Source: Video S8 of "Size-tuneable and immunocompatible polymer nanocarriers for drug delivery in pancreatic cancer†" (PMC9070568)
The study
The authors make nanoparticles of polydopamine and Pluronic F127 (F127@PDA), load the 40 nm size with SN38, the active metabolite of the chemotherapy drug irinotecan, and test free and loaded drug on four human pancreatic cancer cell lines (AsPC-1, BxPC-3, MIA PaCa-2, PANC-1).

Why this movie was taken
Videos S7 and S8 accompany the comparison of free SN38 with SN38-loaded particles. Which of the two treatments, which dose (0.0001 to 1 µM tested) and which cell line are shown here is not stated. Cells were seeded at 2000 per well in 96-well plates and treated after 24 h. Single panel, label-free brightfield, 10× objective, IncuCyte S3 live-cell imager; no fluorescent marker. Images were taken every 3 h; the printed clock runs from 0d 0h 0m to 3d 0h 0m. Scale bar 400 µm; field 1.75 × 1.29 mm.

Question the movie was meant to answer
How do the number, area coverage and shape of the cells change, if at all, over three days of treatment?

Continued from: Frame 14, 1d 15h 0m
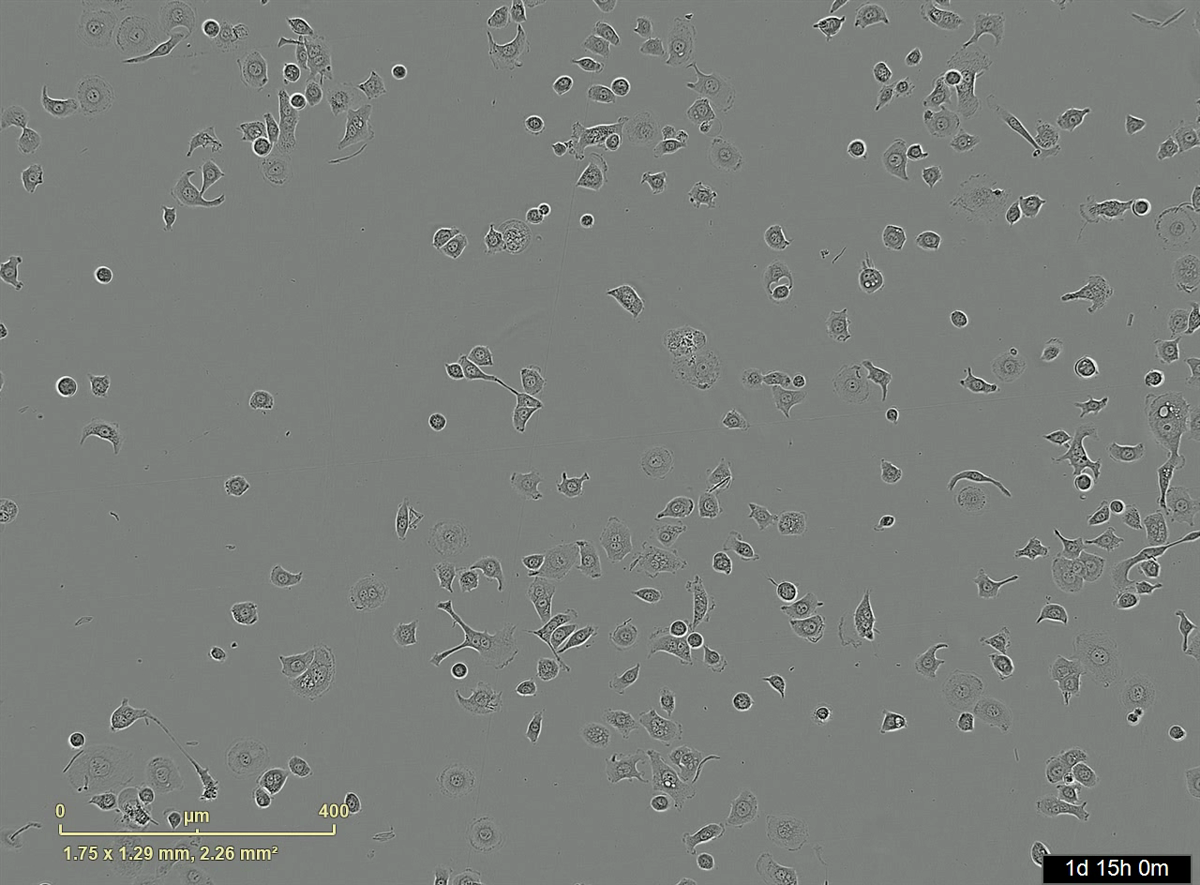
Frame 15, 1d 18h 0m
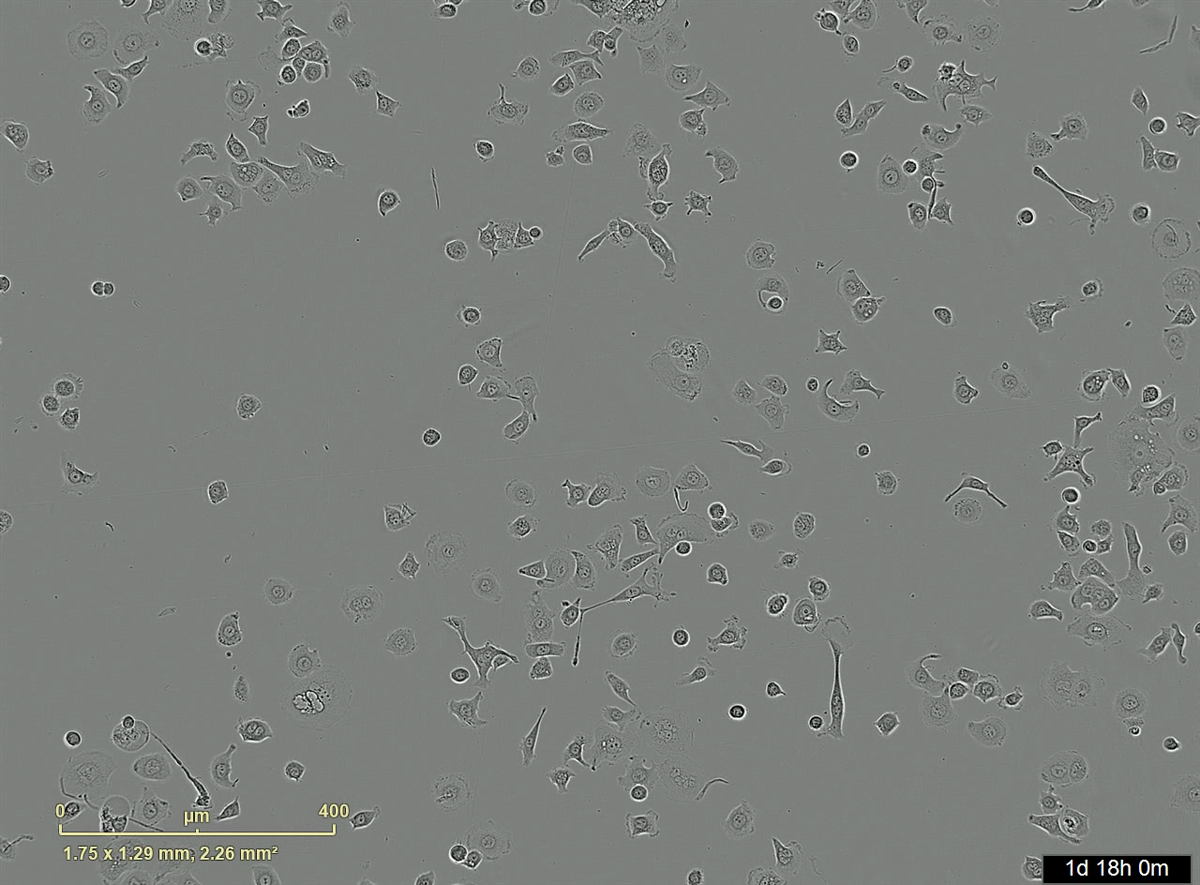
The population still shows no clear net growth, but two cells have probably just divided. At far left, an isolated, bright-rimmed round cell has become two small touching ones, with no neighbour close enough to explain it. Below it, a second, larger round cell beside a compact neighbour has become a group of three. Both mother cells were already rounded at 1d 9h and stayed so through 1d 15h, at least 6 h. Mitosis in cultured cells commonly takes about an hour, so these divisions were probably delayed, though early rounding before mitosis is possible. Any arrest is therefore probably incomplete.

The right-edge giant has re-spread from its pear shape into a thin sheet, so its contraction was a temporary phase of adhesion turnover. Its large vacuole has given way to several small vesicles, perhaps through fission or emptying, and the rounded vacuolated cell has flattened as well. Vacuoles therefore need not precede death. Elsewhere, one broad cell above the lower-left cluster now carries a conspicuous vacuole cluster, possibly swollen endosomes or engulfed debris.

The central remnants form a bubbly knot that still lies within a rounded outline, against a stretched, thin, nucleated cell. Engulfment remains plausible but unproven. At lower left, the spiky star-shaped cell has drawn up into a smooth, rounded body on its long thread. There is no wave of death.

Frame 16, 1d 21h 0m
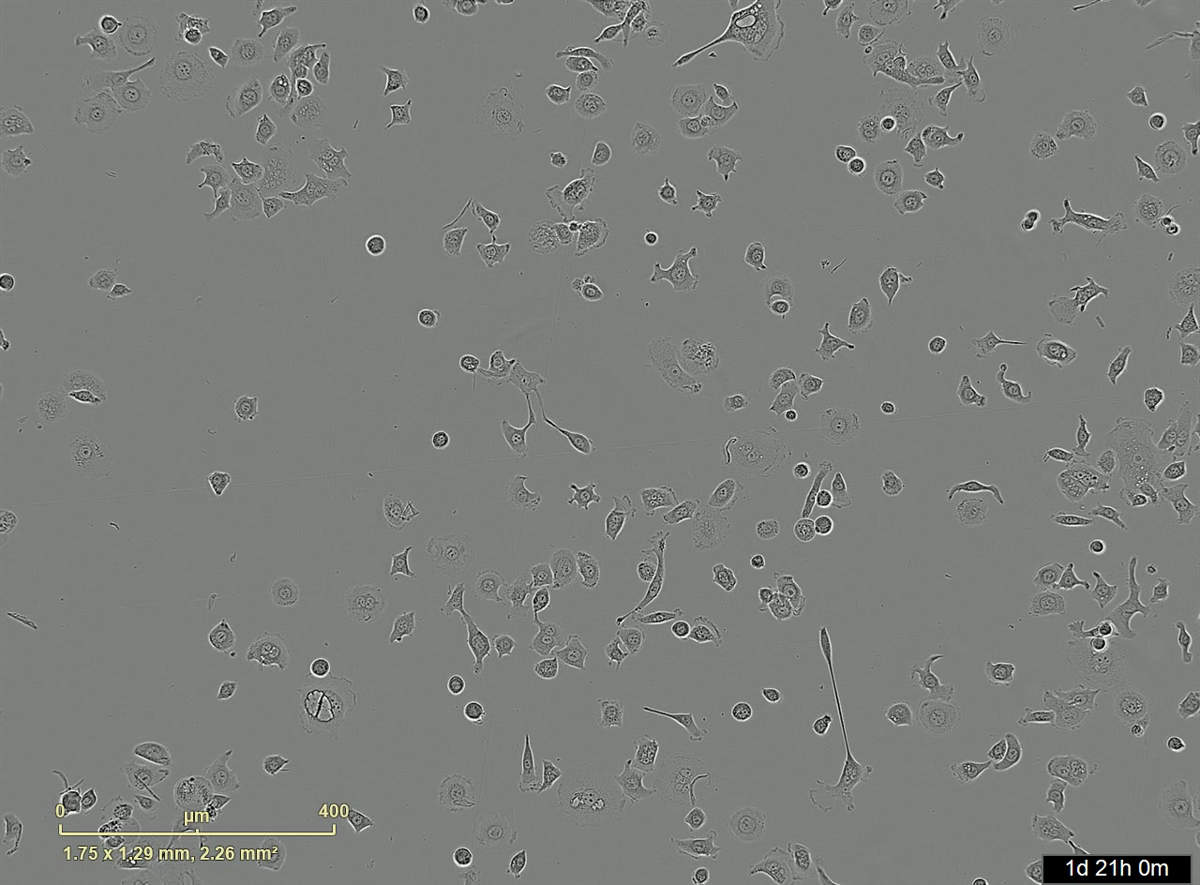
At least two cells have probably completed division and resumed spreading. The two small rounded cells at far left have flattened into separate, irregular cells still side by side, as daughters do when they rebuild adhesions after mitosis; dying fragments would not re-spread. Just below, two of the group of three have spread into very thin, broad, granular sheets, so those probable daughters enlarged within 3 h of dividing. Division remains too sparse to expand the population clearly, so arrest may be partial.

The long cell at lower right has apparently reversed polarity. Its former fan has collapsed into a slim spindle, while the opposite end has advanced roughly 100 µm as a broad front, stretching the cell to about 270 µm. Its protrusive actin and traction machinery therefore still works.

In the broad cell above the lower-left cluster, the vacuoles have become one large, partitioned cavity, probably through fusion or swelling, yet its thin skirt remains attached and its nucleus is still visible beside the cavity. A tailed giant at the top edge also carries a large vacuole. The central remnants again sit within a rounded, granular outline, consistent with engulfment but still not proof. There is no wave of death.

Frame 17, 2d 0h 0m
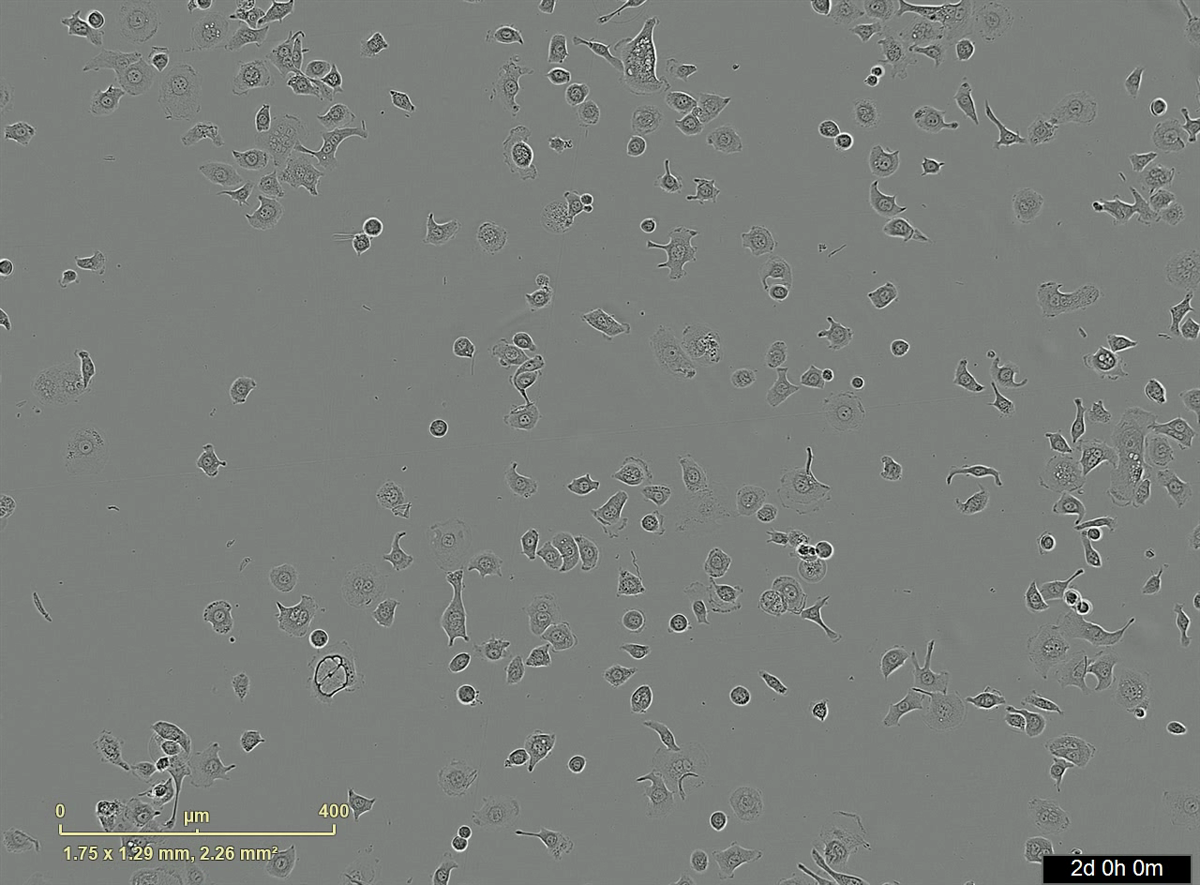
By two days, some cells are becoming heavily vacuolated while the population still neither grows clearly nor collapses. In the broad cell above the lower-left cluster, the cavity now fills most of the body and has pressed the spotted nucleus against one side, but a ruffled skirt still surrounds it. This suggests disturbed osmotic or endosomal control in a cell that remains attached. The vacuolated cell near the upper right, which had rounded and then flattened, now holds larger bright compartments, and the right-edge giant, again narrower, carries enlarged vesicles. Drug stress, engulfed debris or fluid uptake could each produce these.

Contractility and motility persist. The roughly 270 µm cell has lost its long tether; a broad cell farther along its direction of advance is probably the same one after its rear released. The far-left daughters have moved apart, supporting a completed division.

In the group right of centre, a dark, beaded knot beside rounded cells is probably another sporadic apoptosis, though a late mitosis could look similar. The central granular body persists beside its neighbour, so engulfment remains unproven.

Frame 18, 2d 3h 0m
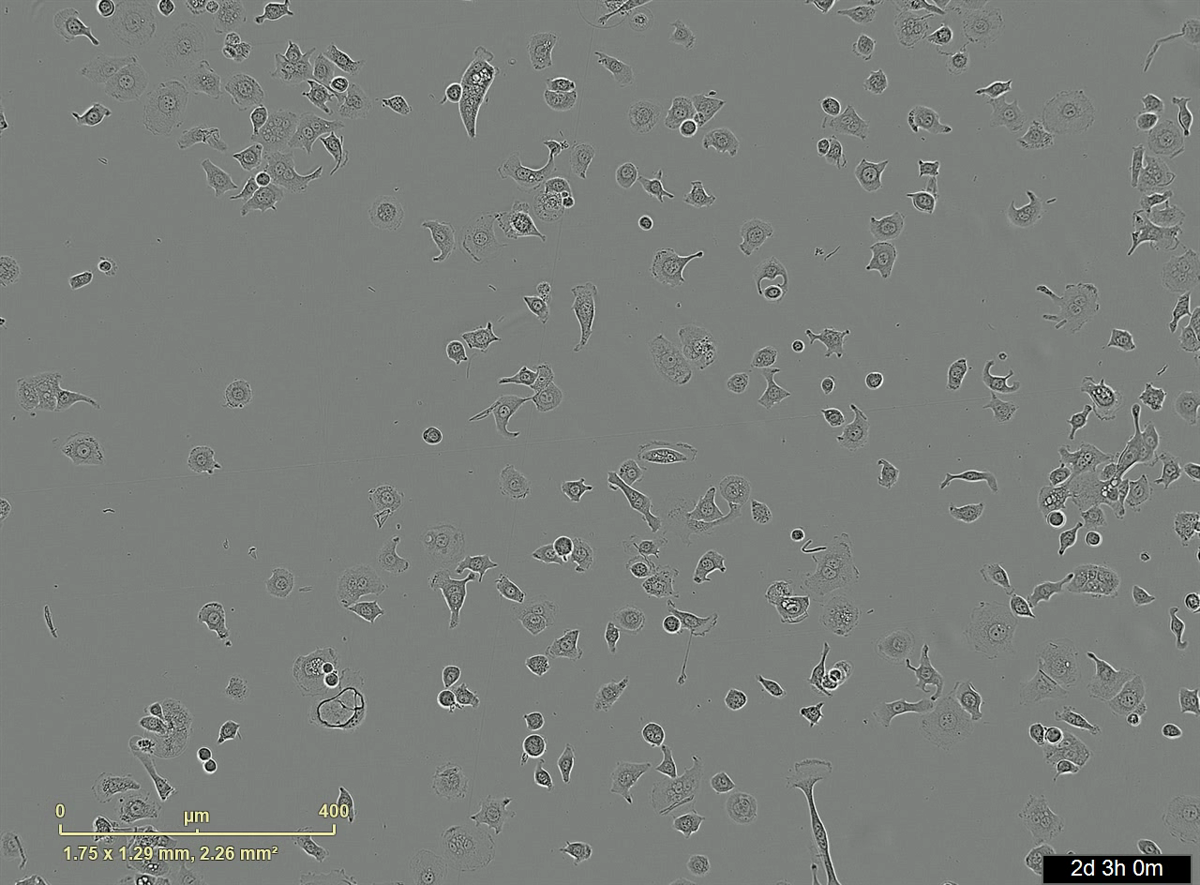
Vacuolation is becoming more common, without widespread loss. The cavity-bearing cell above the lower-left cluster has moved about 50 µm and is still intact. Its cavity has a dark rim and one main compartment, its spotted nucleus is squeezed against that rim, and thin cytoplasm shows on both sides. The cell therefore survives although one vacuole occupies most of its body. Above it, a bright-rimmed round cell has become two small, equal round ones lying over a vesicle-filled neighbour, probably another division. In the right-hand cluster, a previously granular cell has developed several bright vacuoles, suggesting disturbed endosomes or fluid handling rather than anything specific to SN38.

Cytoskeletal function persists alongside this stress. The right-hand giant has drawn its tall sheet into a broader, irregular body but keeps its vacuoles. At the bottom edge, a cell has stretched a narrow body behind a fan-like front, as strong traction against a slow rear would do.

The beaded knot right of centre is gone and a broad, possibly binucleate cell spreads there. Detachment, displacement or engulfment could explain this, so the death there remains unconfirmed. Overall numbers remain similar.

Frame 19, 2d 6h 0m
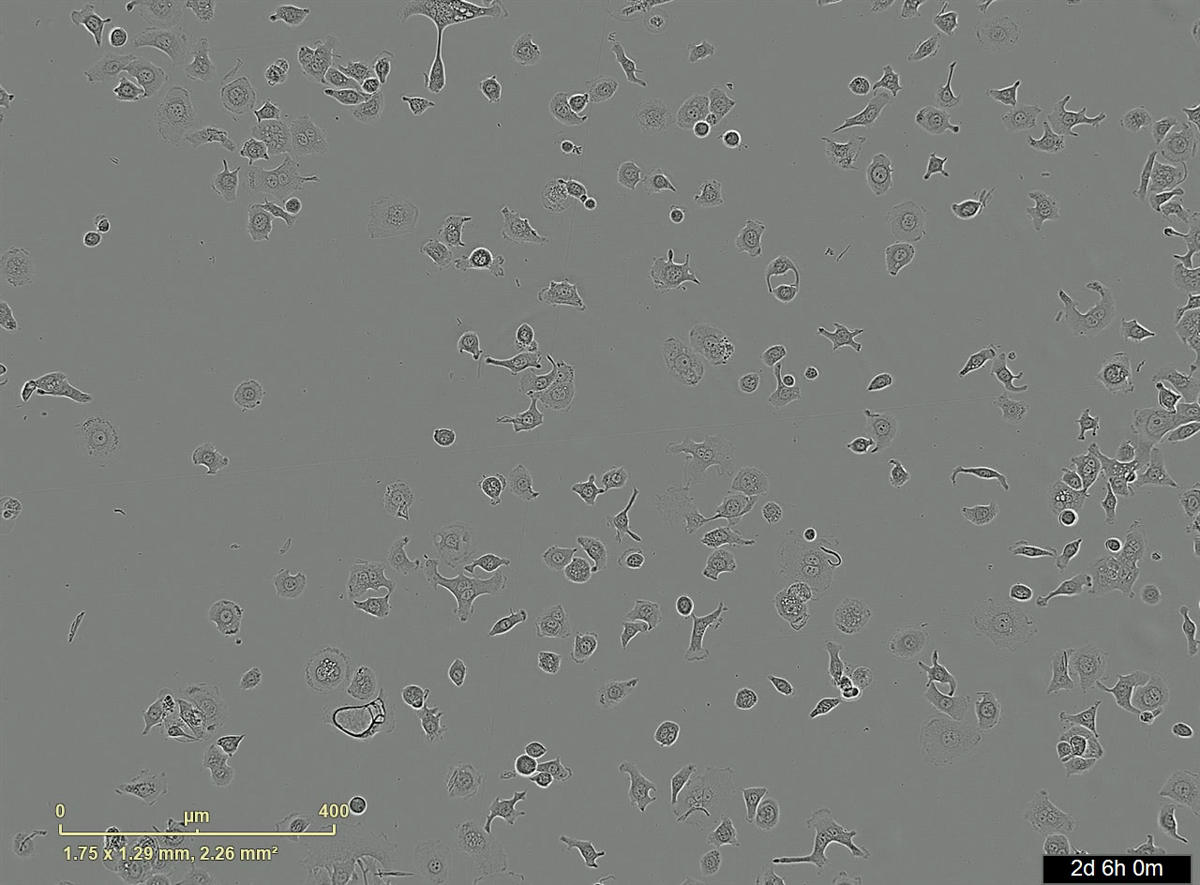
The population still neither expands clearly nor collapses, while its vacuolated and enlarged cells keep working mechanically. The vacuolated giant near the top edge has apparently polarised. Its body has moved toward the edge as a roughly 150 µm-wide front trailing a long stalk, though the swelling at the stalk's end could be its former neighbour. At the bottom edge, the stretched cell has instead withdrawn its fan and become a compact, branched body, so its rear adhesions or a rival protrusion probably won.

Right of centre, the broad cell keeps two nuclei within one continuous thin outline, strengthening the binucleate reading. Failed cytokinesis or fusion could explain it, but two closely apposed cells are not excluded. Near the right-hand cluster, a smooth oval body has opened into a lobed, nucleated patch, perhaps several cells loosening.

At lower left, the cavity-bearing cell has lengthened, with smaller compartments crowded at one end and a thin skirt still beside them, so it still holds its adhesions. A flat, granular cell has settled against it, probably one of the two small rounded cells seen 3 h ago after spreading, and the broader neighbour carries bright vesicles. Debris uptake is possible there but unproven.

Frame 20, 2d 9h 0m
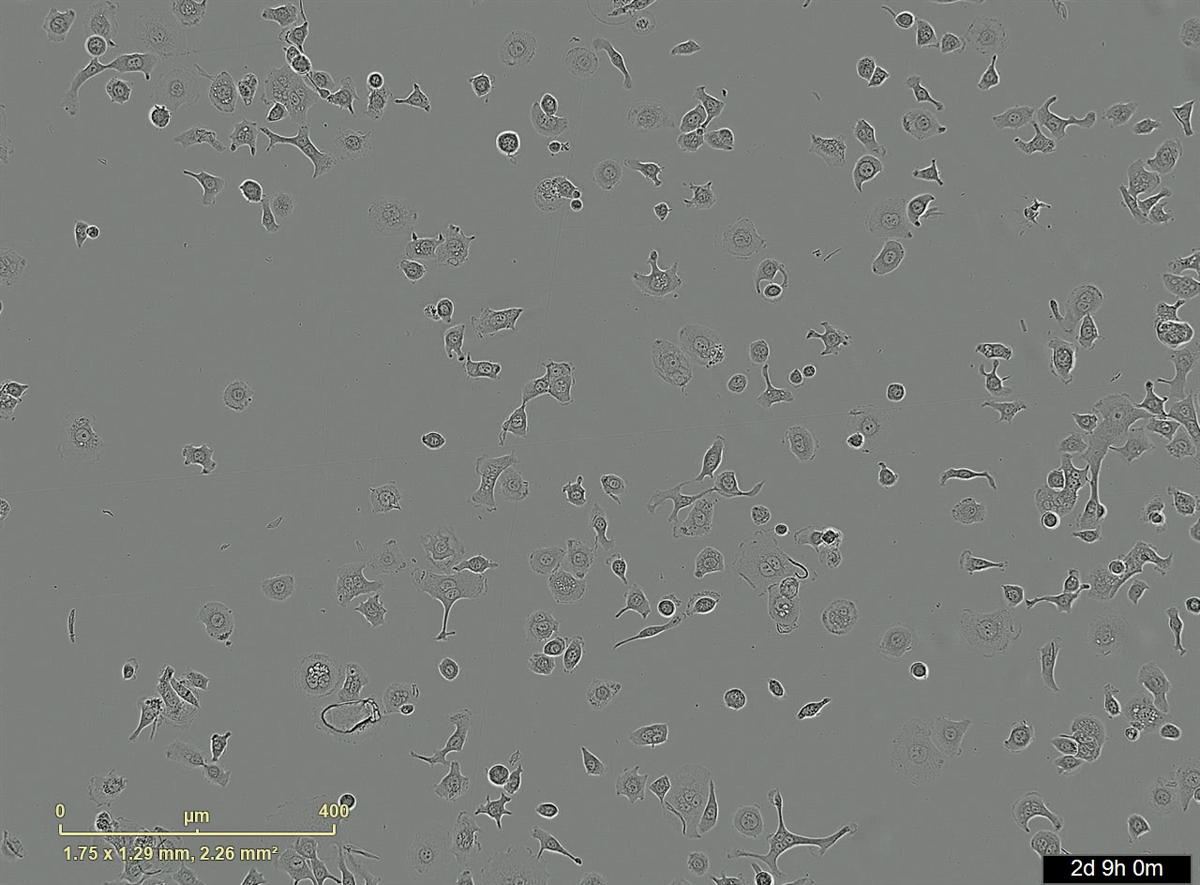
The large cells continue to spend their activity on traction rather than net growth. The stalked giant at the top edge has left the field together with its stalk, more than 100 µm long. A three-armed cell with a hair-thin fibre now lies near where the terminal swelling had been, so the swelling may have been a neighbour that came loose rather than the giant's own rear. In the right-hand cluster, a broad cell now appears joined to a tapering process, together spanning nearly 200 µm, though the far end may be another cell. At the bottom edge, the compact branched cell has re-extended long arms.

Right of centre, two nuclei still share one outline, favouring a binucleate cell. At lower right, a branched cell has apparently rounded up with a bright rim, which could mean mitosis, detachment or early death. A star-shaped, apparently binucleate cell near the upper right has shrunk to a spiky knot, probably another sporadic death. At lower left, the cavity-bearing cell keeps a thin skirt and stays attached. Vacuolated cells persist, and total numbers change little.

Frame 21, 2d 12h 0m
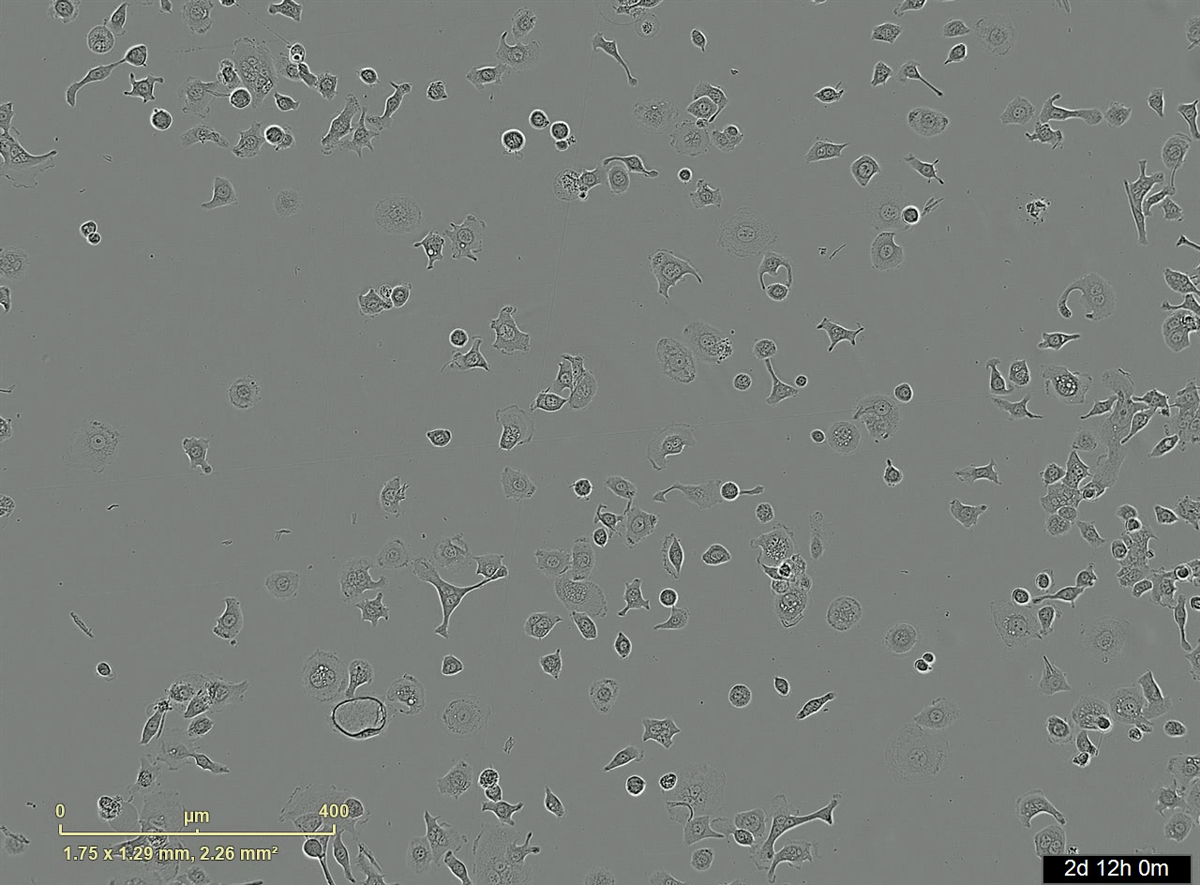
The population still shows no clear net growth or collapse, but one rounded cell has probably divided and another cell has fragmented. At lower right, the isolated bright-rimmed cell has become two small touching bodies, favouring mitosis over detachment; early death by fragmentation remains possible until the bodies re-spread. Near the upper right, the spiky knot has broken into a loose group of granules, strengthening the case for apoptosis there.

Vacuolation continues. Left of the right-hand cluster, a flattened cell now carries many bright vacuoles around its nucleus yet stays attached, so this stress still does not mean immediate death. The long process in that cluster has been replaced by a thin sheet, and its dark nucleated end is no longer distinct, so that end was probably another cell.

Right of centre, the cell that held two nuclei is now smaller and so full of granules that its nuclei cannot be counted; a separate slender cell nearby may be an arrival. The binucleate reading is neither strengthened nor refuted. At lower left, the cavity has become a smooth oval with the thin cell body pressed along its rim, so the vacuole has probably merged its last compartments and the cell persists around it.

